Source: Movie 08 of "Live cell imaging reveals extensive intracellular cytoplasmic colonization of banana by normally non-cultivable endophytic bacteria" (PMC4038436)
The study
The authors use live imaging of banana tissue sections, callus, cell suspensions and protoplasts, with and without stains, to ask what the small moving particles seen inside fresh banana cells are.

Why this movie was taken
It belongs to the work on isolated cells and protoplasts. Banana cells were treated with cellulase and pectinase, rinsed repeatedly, mounted in 0.005 % safranin and viewed by bright-field microscopy (×100 objective, ×1000 magnification). Safranin is a red dye that stains pure bacterial cultures red; it can also colour plant tissue, so pink or red alone does not identify a structure. The cultivar is not given for this movie (the paper's default is Grand Naine), nor is the source tissue. Single panel, colour camera. The printed clock runs from 00:00:00 to 00:00:30, read as 30 s. Some movies in the study include vertical fine focusing; whether this one does is not stated. No scale bar; no structures are labelled.

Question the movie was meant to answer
What can be seen inside the enzyme-treated, safranin-stained cells, does any of it move, and where in the cell?

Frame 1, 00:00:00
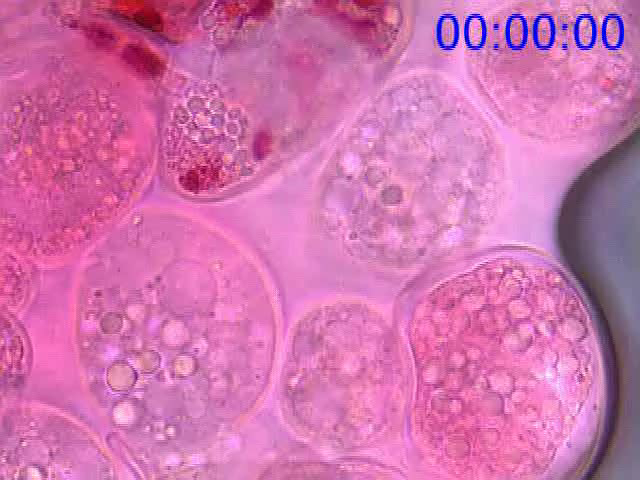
Pectinase has loosened the pectin holding these banana cells together and cellulase has thinned their walls, so most now lie as separate, rounded bodies. Digestion looks incomplete: the cell beside the air bubble keeps an outer boundary, probably residual wall, with its granular contents drawn back from it. In a healthy plant cell, a thin layer of cytoplasm surrounds a large vacuole, and myosins pull organelles along actin, producing directed streaming. Particles can also jiggle by Brownian motion, which needs no living machinery, or swim if they are motile bacteria. The movie asks whether anything inside moves, and where; the type of path would help separate these explanations.

The cells start in very different states. The bubble-side cell is crowded with round, vesicle-like bodies and strongly stained, whereas the large rounded cell across the field has paler contents, with refractile spheres and tiny dark granules clustered in part of it. The spheres could be small vacuoles, plastids with starch or oil droplets. Another cell has vesicles and a densely stained mass gathered at one end, suggesting collapsed cytoplasm. Uneven safranin uptake probably reflects differing membrane damage and binding, so some cells may be dying. A single frame cannot yet show motion, and stain alone cannot identify the granules as bacteria.

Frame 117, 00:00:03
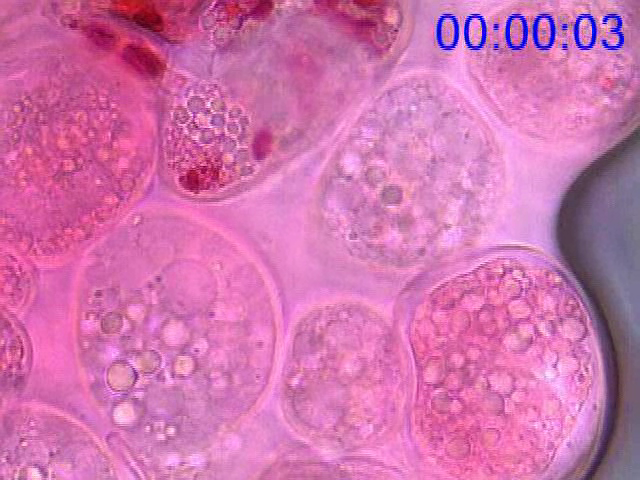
The cells hold their large contents almost still for these three seconds, so there is no sign of bulk cytoplasmic streaming. In the large rounded cell, the refractile spheres keep their places relative to one another, and the crowded vesicles of the bubble-side cell stay packed. Fine specks do move. In the pale cell, a dark speck near the edge facing the bubble becomes distinct within about two seconds and then shifts back and forth by more than its own width. In a partly visible cell touching the large cell, away from the bubble, specks wander and change outline inside a round, pale compartment, probably a vacuole. A fainter speck also shifts low in the large cell's own broad, round, clear compartment.

The dark granules clustered beside that compartment barely move, so the mobile specks are probably free in fluid while the granules are held. Changing directions fit Brownian motion in vacuolar sap, where small particles jiggle more than large ones, but do not rule out weak swimming by bacteria. Stillness of the large bodies is not proof of death, since stressed living cells can also stop streaming.

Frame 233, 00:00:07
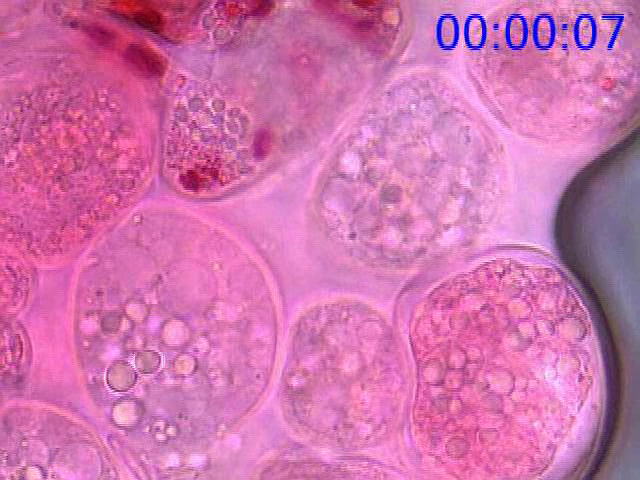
The cells still show no bulk streaming, but fine specks keep moving inside them. In the large cell, a speck near the base of the broad clear compartment moves up along its margin beside the clustered granules, covering more than half the width of a large sphere in about two seconds. In the pale cell, the dark speck at the bubble-facing edge keeps changing direction and outline, at times looking like a tumbling pair, yet stays within a few of its own widths. Both paths wander, as expected of Brownian motion in a fluid pocket; neither is the sustained straight run that myosin-driven transport or swimming would give.

The large cell's refractile spheres keep their arrangement, and the packed vesicles of the bubble-side cell stay beside the same neighbours. The sharper rims on those spheres, the finer granules now visible in the stained cell above them and the softened vesicles in the cell with the dense mass appear together. A focus shift explains these better than a response by the cells, and shows that the contents lie at different depths.

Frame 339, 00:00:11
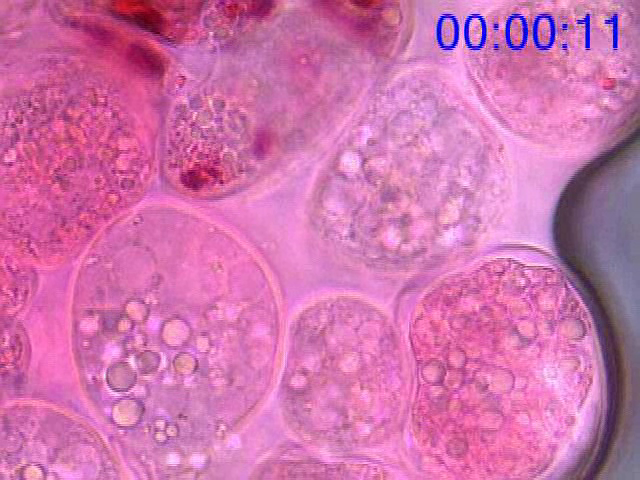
The cells still hold their larger contents in place, with no streaming and no visible shrinkage or bursting, while specks move freely in clear spaces between them. In the large cell, two broad round outlines meet at the dark granule cluster and are probably vacuoles. Inside one, a dark speck wanders for about a second; in the other, a bright speck drifts beneath the upper margin and then hovers. The spheres and clustered granules keep their neighbours, so they are probably held in viscous or gelled cytoplasm or wedged between vacuoles. The bubble-side cell's contents stay drawn back from the boundary, so no rapid osmotic change is evident.

Focus is still shifting: the heavily stained cell's granules resolve into small round bodies, while the pale cell's dark central body and the bodies beside the dense mass blur. The speck near the pale cell's bubble-facing edge jiggles around one spot and dims for a time. Direction-changing paths favour Brownian motion over sustained myosin transport or swimming, but cannot show whether the specks are organelles, debris or bacteria.

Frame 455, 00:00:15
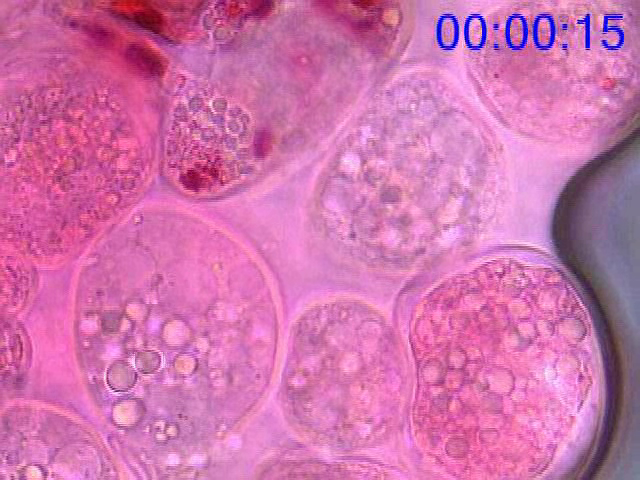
The cells show no streaming, and this focal level reveals more of their fixed internal architecture. In the cell with the dense mass, the bodies beside it sharpen again into a tight cluster, most with dark centres and pale rims, that keep their places. These could be plastids, small vacuoles or other granules packed in residual cytoplasm. The mass could be condensed cytoplasm or a nucleus, since safranin binds both. The bubble-side cell likewise shows more vesicles packed together, its contents no further drawn back.

The pale cell's dark central body returns where it had blurred, so it stayed put while focus moved. A darker sphere in the large cell, beside neighbours that hold position, probably reflects the same lens-like effect rather than dye uptake.

Movement continues among the finest particles. The speck at the pale cell's bubble-facing edge darkens again, shifts about and blurs away, probably leaving focus. In the large cell, small specks jiggle just inside the margins of the round, probably vacuolar compartments. They change direction and stay near the margin, which is compatible with Brownian jiggling and not diagnostic of bacteria.

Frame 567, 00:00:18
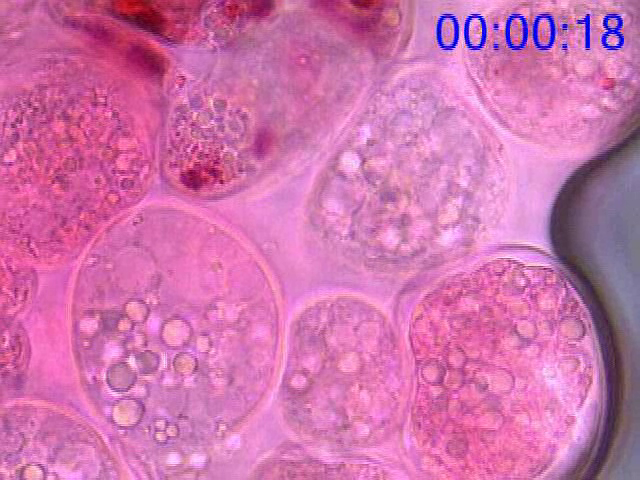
The cells still transport nothing in bulk, but free specks move in the large cell's clear compartments. One sits near the top of the broad round outline and another appears inside it, moving toward the granule cluster over about two seconds; a further speck jiggles on the other side of that cluster. They are probably suspended in vacuolar sap and driven by Brownian motion, since none keeps a straight course, though weak swimming cannot be excluded.

The spheres keep their neighbours while their appearance changes: two adjoining spheres lose their bright halos and look darker inside, others gain crisp rims, and the four-part cluster below is clearly resolved. The darker sphere seen earlier also becomes less distinct, supporting a lens effect of focus rather than dye entry. The spheres probably differ in depth or refractive index, as droplets and watery vacuoles would, but this does not identify them.

In the bubble-side cell, some packed vesicles sharpen and a small dark body appears between them, with no further withdrawal of the contents. Focus can explain this without fusion or growth.

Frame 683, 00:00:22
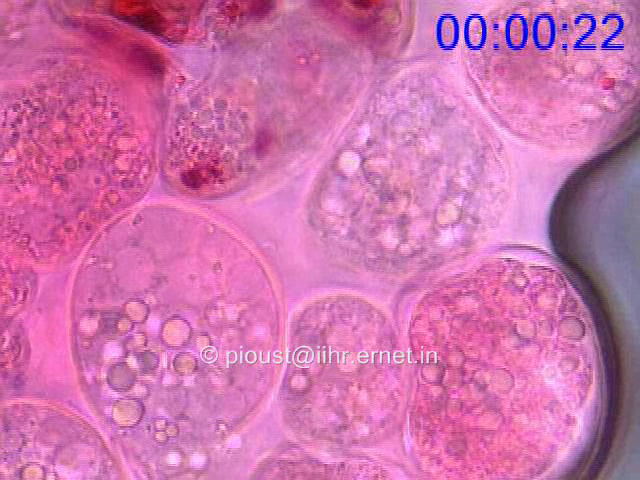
The cells remain mechanically quiet, with no streaming, fusion, bursting or swelling, while one speck now roams openly. It comes into view in the middle of the large cell's clear, round compartment and moves by about its own width or more each second, turning as it goes. The granules at the compartment's edge and the spheres below stay put over the same seconds, so drift of the whole cell cannot explain it. It is probably loose in vacuolar sap. Such a turning path fits Brownian motion and does not show myosin transport or bacterial swimming.

In the bubble-side cell, the large vesicle near the drawn-back edge turns darker and crisper but keeps its size and neighbours. Gradual sharpening of spheres in the pale cell over the same seconds points to focus, not dye uptake. In the cell with the dense mass, the bodies lose their pale rims and look like dark spots in roughly the same places, so the rims depend on focus and cannot by themselves separate plastids from small vacuoles.

The large cell's spheres, including the four-part cluster, gain no obvious safranin. Oil, starch or dye-excluding membranes could each explain that.

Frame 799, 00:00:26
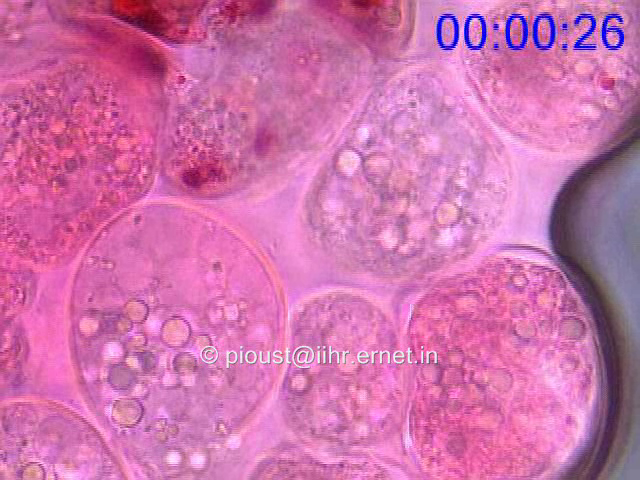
The cells still show no streaming, fusion or volume change, and the large cell now shows two specks behaving differently. The roaming speck in the clear, round compartment travels nearly half a large sphere's width in about a second and a half, then vanishes near the compartment's far side, probably by leaving focus. Close by, a larger speck darkens over these seconds but stays at one spot. Movement of the first suggests watery, probably vacuolar, fluid; stillness of the second suggests that it is attached to a membrane or held in cytoplasm between vacuoles. Its darkening fits focus better than dye uptake. Another fine speck keeps jiggling beside the granule cluster.

The four-part cluster below the spheres loses its clear outline without leaving its place. The bodies beside the dense mass blur at the same time, while a rounded body beside the pale cell's bright sphere sharpens, so the focal plane has probably shifted again. The bubble-side cell's large vesicle softens slightly, its neighbours unchanged. No straight, sustained run shows directed transport or swimming.

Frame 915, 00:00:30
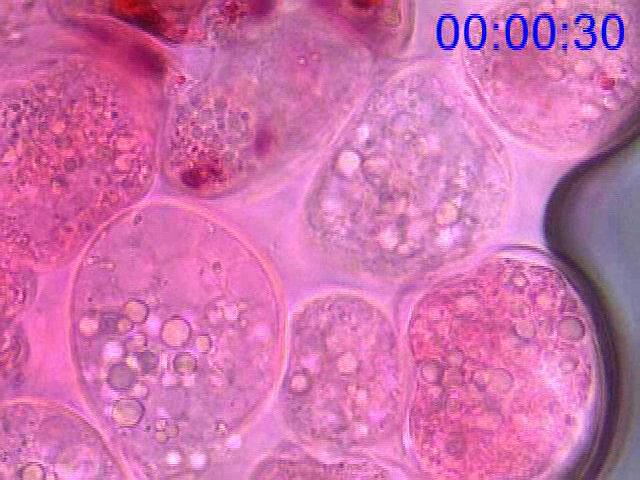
The cells end the 30 s with their larger contents held in place, but fine specks are still moving. In the large cell, one wanders inside a broad round outline, another moves beside the granule cluster, and a third shifts from place to place right beside the anchored speck, which does not move. The anchored speck pales slightly and looks more ring-like, as a small round body would when focus changes. The moving specks are probably suspended in vacuolar sap; their short, turning paths fit Brownian motion. Beside the dense mass, the blurred bodies regain slightly clearer rims in the same places, and some bubble-side vesicles sharpen with no fusion or widening of the gap, so these changes look optical.

In leaf cells of another plant, myosin-driven organelles average about 0.6–1.5 µm per second (PMC4591342), enough to rearrange organelles within 30 s. No such rearrangement appears here, so actomyosin transport is probably stalled or very weak, perhaps from enzyme and dye stress or cell death. The remaining motion needs no living machinery; these views neither demonstrate swimming bacteria nor exclude bacteria among the moving specks.

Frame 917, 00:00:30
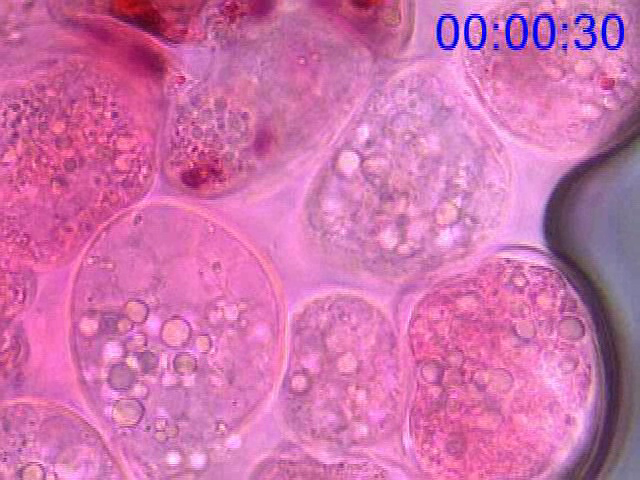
The cells do not visibly change in this last fraction of a second. In the large cell, the spheres, the ring-like anchored speck above them and the small dark granule beside the four-part cluster all keep their places. The fine mobile speck beside the anchored one is still there and alters slightly in outline, but a change this small is not evidence of movement on its own. So short an interval adds little about transport, since even active streaming might carry an organelle only a short way.

The four-part cluster remains visible where its outline was lost earlier, which favours focus over rotation or dispersal. The movie therefore ends with the larger bodies held in place, probably by gelled cytoplasm or crowding, and with fine specks loose in clear, probably vacuolar, spaces, where Brownian motion could explain their wandering. Without an untreated comparison, it cannot show whether enzyme, dye or cell death stopped streaming, and the specks' identity remains open.

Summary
Pectinase and cellulase have loosened these banana cells into mostly separate, rounded bodies, and safranin shows that they are in different states. At 00:00 the bubble-side cell is heavily stained, crowded with vesicle-like bodies and drawn back from an outer boundary, probably residual wall. The large cell is paler and holds refractile spheres beside broad, clear, rounded compartments, probably vacuoles; another cell has granules gathered beside a dense, strongly stained mass.

Two kinds of content behave differently. The spheres, vesicles and clustered granules keep their neighbours from 00:00 to 00:30, with no bulk streaming. Fine specks in the clear spaces move throughout, changing direction as they go. Larger bodies also change between bright and dark across several cells, with partial reversals near 00:15, so focus explains this better than dye uptake. Cell outlines broaden and narrow again with the same focus change before broadening late on, so focus probably explains this too, though slight swelling cannot be excluded. Transport along actin is probably stalled by digestion, dye or death.

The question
The cells contain refractile spheres, packed vesicles, rimmed granules, dense stained masses and fine specks. Only the fine specks clearly move. They do so inside the large cell's round compartments through most of the movie, inside a similar compartment of a partly visible neighbouring cell, and at the pale cell's bubble-facing edge until about 00:14. The clearest example roams the large cell's clear compartment from about 00:21 to 00:24, covering more than half a large sphere's width, while a speck beside it stays anchored. Paths wander rather than run straight, as Brownian motion in vacuolar sap would give. No sustained path shows myosin-driven transport or swimming. In grape cells, workers who interpret such specks as bacteria report motion that mostly looks Brownian and persists at this low safranin dose (PMC7912260). Appearance and motion here cannot settle whether the specks are organelles, debris or bacteria.

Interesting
First, movement is limited to clear, rounded spaces, while granules at their margins are fixed. This suggests that sap remains fluid although cytoplasm is immobile or gelled. Confidence is moderate, because a bright-field view cannot prove that a speck lies inside a compartment. A vacuolar membrane dye with high-speed tracking at fixed focus would test this, and comparing live with fixed cells would help separate thermal from powered motion.

Second, neighbouring spheres in the large cell respond differently to focus: at 00:18 two look dark while others stay bright. They may be oil, starch-bearing plastids or small vacuoles, or one type at several depths. I am confident of the contrast difference, not of identity. Nile red, iodine, polarised light and a focal series would separate these.

Third, neighbouring cells stain very differently, and one concentrates dye in compact bodies. Membrane damage, condensed cytoplasm or phenolic deposits could explain this. The difference is clear, its cause unknown. Fluorescein diacetate with propidium iodide before safranin, plus DNA and phenolic stains, would help.

